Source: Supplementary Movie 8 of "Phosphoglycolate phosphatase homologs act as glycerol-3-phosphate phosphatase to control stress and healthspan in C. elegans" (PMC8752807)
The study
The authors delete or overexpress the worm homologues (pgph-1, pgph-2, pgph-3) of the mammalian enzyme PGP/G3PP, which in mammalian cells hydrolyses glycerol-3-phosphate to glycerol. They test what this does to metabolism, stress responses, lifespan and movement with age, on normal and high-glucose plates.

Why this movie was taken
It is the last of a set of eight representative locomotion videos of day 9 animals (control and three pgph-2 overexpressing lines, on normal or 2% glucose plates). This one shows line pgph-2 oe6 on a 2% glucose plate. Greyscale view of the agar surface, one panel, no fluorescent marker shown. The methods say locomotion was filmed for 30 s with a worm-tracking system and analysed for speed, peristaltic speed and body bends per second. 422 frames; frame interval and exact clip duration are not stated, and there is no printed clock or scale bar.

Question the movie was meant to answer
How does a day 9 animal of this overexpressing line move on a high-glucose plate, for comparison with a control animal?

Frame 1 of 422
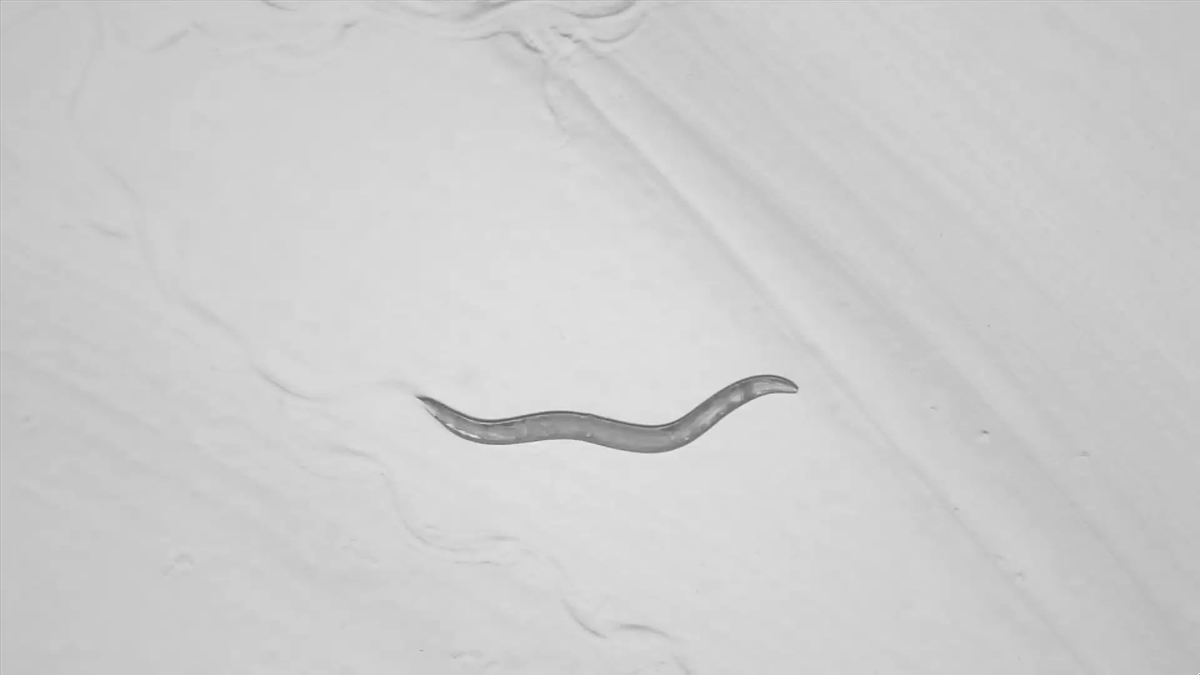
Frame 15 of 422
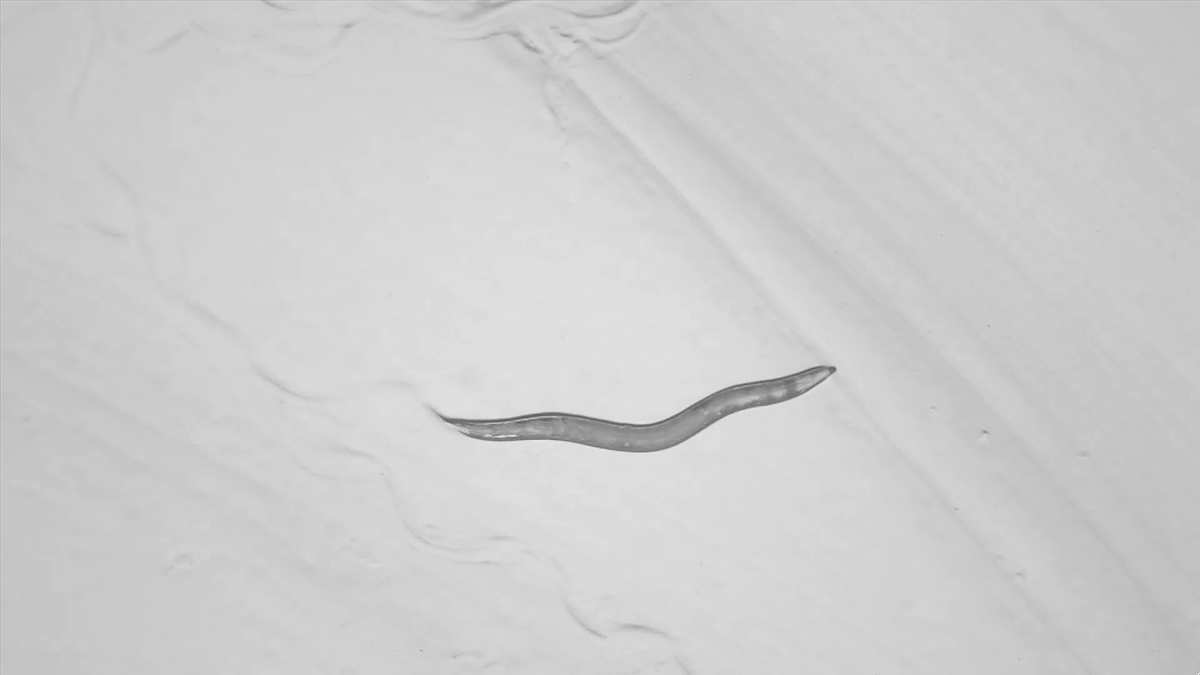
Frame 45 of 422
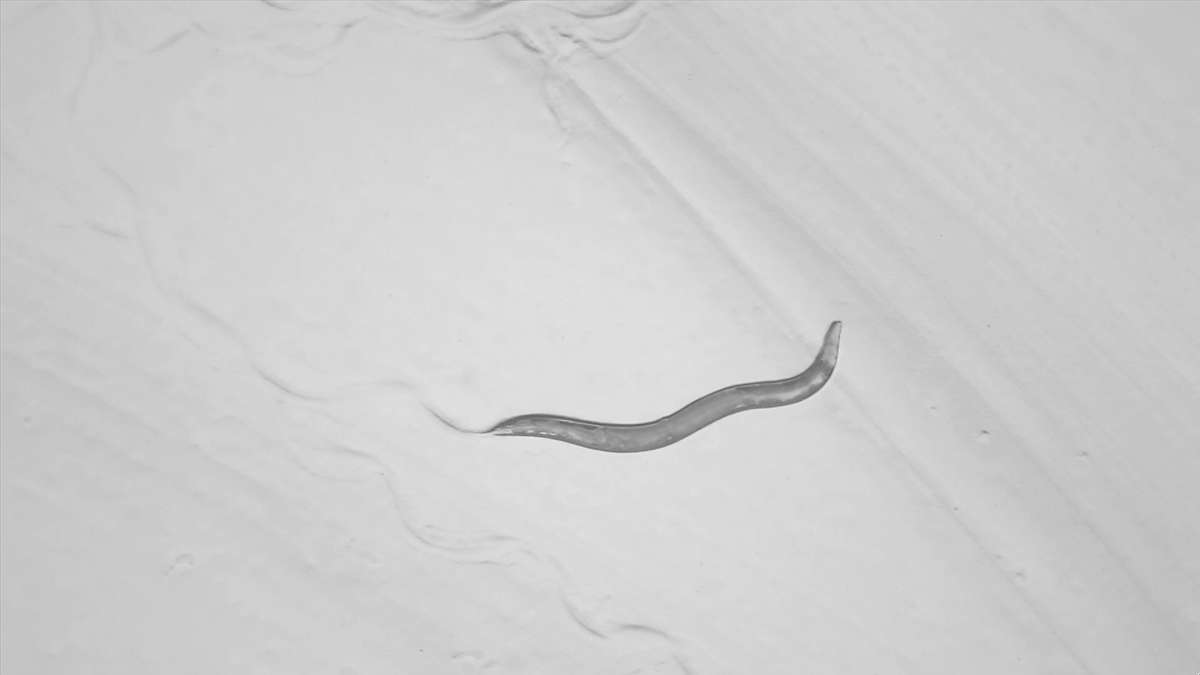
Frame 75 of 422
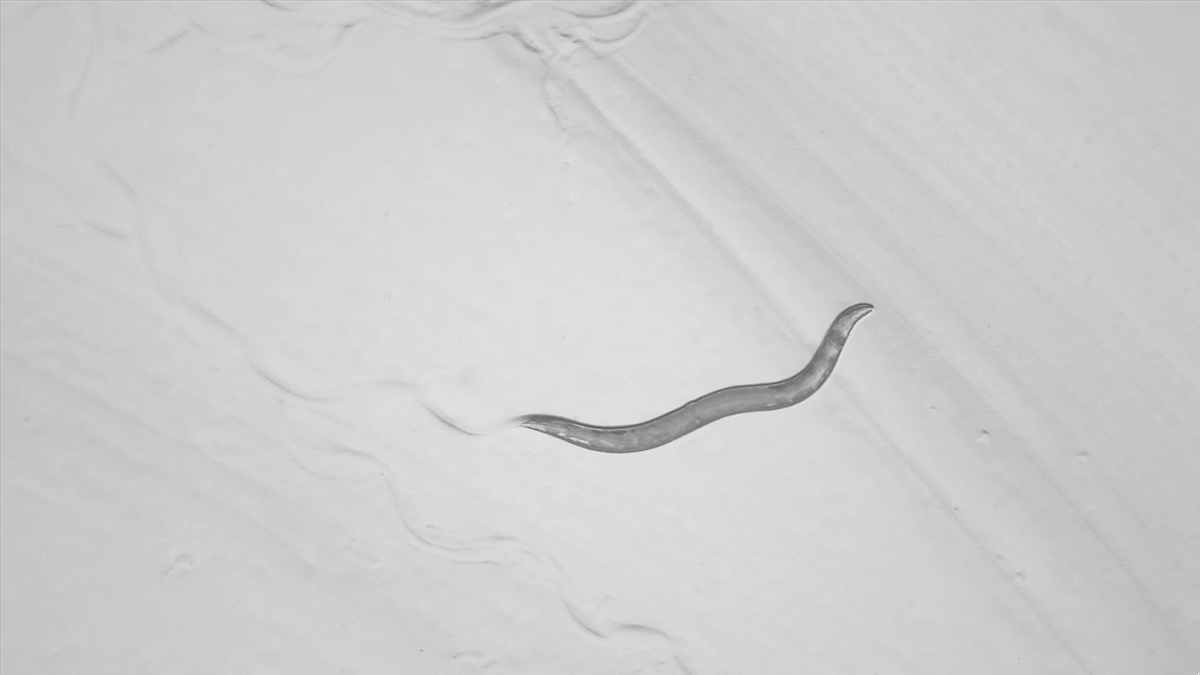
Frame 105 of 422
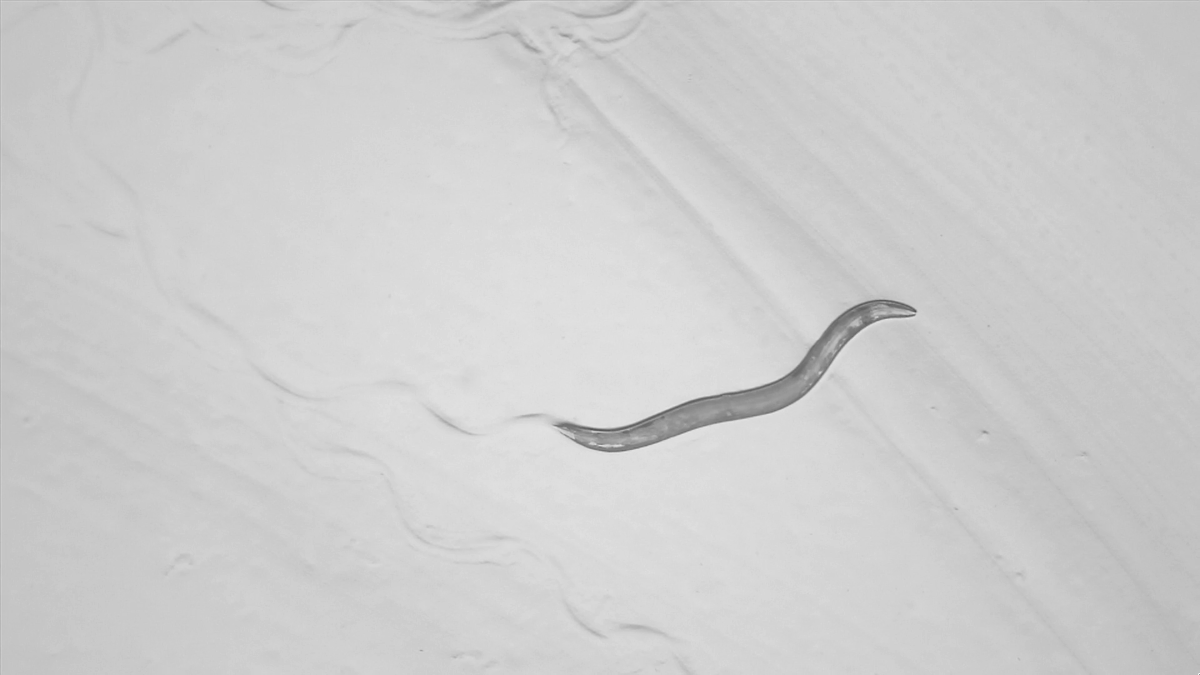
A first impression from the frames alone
The old track suggests the animal was already circling the same way before the recording and before the ridge. Frames: at frame 1 a faint groove already joins the tail. It comes down the far side of the pale smooth area and bends round toward the tail. During the clip the animal extends this groove as an arc of the same sense, so groove plus fresh track make one long curve, turning by well over the roughly 60° in the notes. Fainter marks along the far edge of the smooth area could continue it into an open loop one to two body lengths across, but that link is uncertain. Inference: if the groove is this animal's own, the bias predates the ridge and lasts for many head cycles. A sustained dorsoventral bias (unequal muscle, motor neuron or head-circuit drive) or a local-search state then fits better than a response to the ridge. The notes used only the in-clip turn.

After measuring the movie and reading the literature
Worm's older track bends the same way
An old worm crawling on agar leaves a track that continues, in the same leftward curve, a fainter groove already behind its tail when filming began, but the groove forks and weakens abruptly near the tail, so it may not record one uninterrupted turn by this animal, and long gentle arcs are in any case normal for this worm.

What could not be tested comes first: there are no frames before the clip, no longer recording of this animal, and the vulval side is unreadable. The claim of a lasting one-sided bias therefore stays untested, in one animal.

A worm crawling on agar presses a trail that records its posture. The first reader saw an older groove behind the tail and proposed that the animal was already circling before filming and before the ridge.

The geometry largely holds. The background is stationary and a groove runs from the top edge, down the left of a smooth area, to within 1.3 px of the frame-1 tail. With undulation removed, heading rises from about -78 to -12 degrees in the old groove, to about +12 under the frame-1 body before the ridge, and to about +74 at and beyond it: about 150 degrees to the left over 3.8 body lengths. The rate is uneven: about 0.14, 0.08 and 0.11 degrees per pixel in those three parts. The arc probably began before the ridge, but the ridge may have added to it.

Three things weaken the claim of one continuous track. Groove contrast about doubles at the frame-1 tail at matched heading, with a dip and small offset, and freshly bared groove fades too slowly in the clip to explain this. Movie 1, a control, shows a similar step (1 of 1 checked). A halt before filming is my inference; heading and substrate also change contrast. Second, the groove forks 0.4 body length behind the tail, with a branch to the lower right, so the upper trunk could be another worm's or an earlier pass. Third, the suggested closure into a loop fails: the groove leaves the field at the top edge.

None of five other movies opened has a comparable uninterrupted arc; the one other animal of this line, on a normal plate, swings both ways. With one animal per condition, some barely moving, this says nothing about genotype or glucose.

The paper measures speed, peristaltic speed, body bends and size, and nothing I read or opened reports path curvature. The nearest work, PMC2982830, already describes an abundance of arcs between sharp turns, with orientation memory of two minutes or more. PMC3391229 treats whole trails as posture records, and PMC4653917 shows gradual curving near a chemical border.

I conclude that this animal probably turned left before the ridge and that the adjoining groove is probably its own. The cause is open and an ordinary arc suffices.

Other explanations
1. Upper trunk made by another worm or an earlier pass, trunk to lower-right branch, which this animal joined at the fork. For: fork, doubled branch of similar contrast, fade past the fork, contrast step. Against: the main groove is the smoother continuation; the branch leaves at about -76 deg. About 40%.
2. Ridge response adding to the arc. For: heading gains about 60 deg at and after the ridge, at a rate (0.11 deg/px) above that under the frame-1 body (0.08). Against: the old groove's rate is higher still (0.14), if it is this animal's. As sole cause about 10%; as a contributor about 30%.
3. Steering by surface relief along the rim of the smooth area. For: the groove lies at its edge. Against: the track crosses the ridge and scratched agar without following either. About 15%.
4. Fixed dorsoventral bias. For: same sense over up to 3.8 body lengths. Against: uneven rate, no vulval side, n = 1, and the one other animal of this line swings both ways (Movie 4, normal plate). About 10%.
5. Local search or off-food state. For: arc on an apparently bare surface. Against: food and time off food unknown. Cannot tell.
6. Unseen chemical gradient, as in gradual curve avoidance (PMC4653917). No evidence either way.
7. Drift or codec artefact. Against: background static, groove present early and late. Under 3%.
Rivals overlap and do not sum to 100%.

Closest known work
Nearest, PMC2982830 (passages opened): trajectories of C. elegans are gently curving segments broken by sharp turns; between them orientation memory can last two minutes or more, with non-monotonic correlations corresponding to an abundance of arcs. Same: long arc without sharp turns. Different: tracked centroid paths, not a groove read backwards in one day 9 pgph-2 oe6 animal on glucose. PMC3391229 (passages opened): whole trails of worms crawling without slip analysed as posture records. PMC4653917 (passages opened): gradual reorientation near an acid border, a similar turn with a defined stimulus. Pierce-Shimomura 2005 on turning bias is only a reference seen in PMC3391229; not opened. Left as new: only this single example, not a new phenomenon.

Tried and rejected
Vulval side from enlarged frames: unreadable. Groove fading as a clock: change in the clip too small to date the old groove. Linear heading fits (57-68 deg per body length in the old groove, 62 under the frame-1 body, but only 21-23 deg in total on shorter pieces) depend on undulation phase, and the frame-1 fit includes head track redrawn after frame 1; extreme-midpoints used instead. My first claim of a nearly uniform rate with no effect at the ridge rested on heavy smoothing and is withdrawn. Movie 1 trace more than about 60 px behind its tail jumped off the faint groove and was not used. Searches for groove-following and dorsoventral circling gave no closer paper. Movies 2 and 3 not opened.

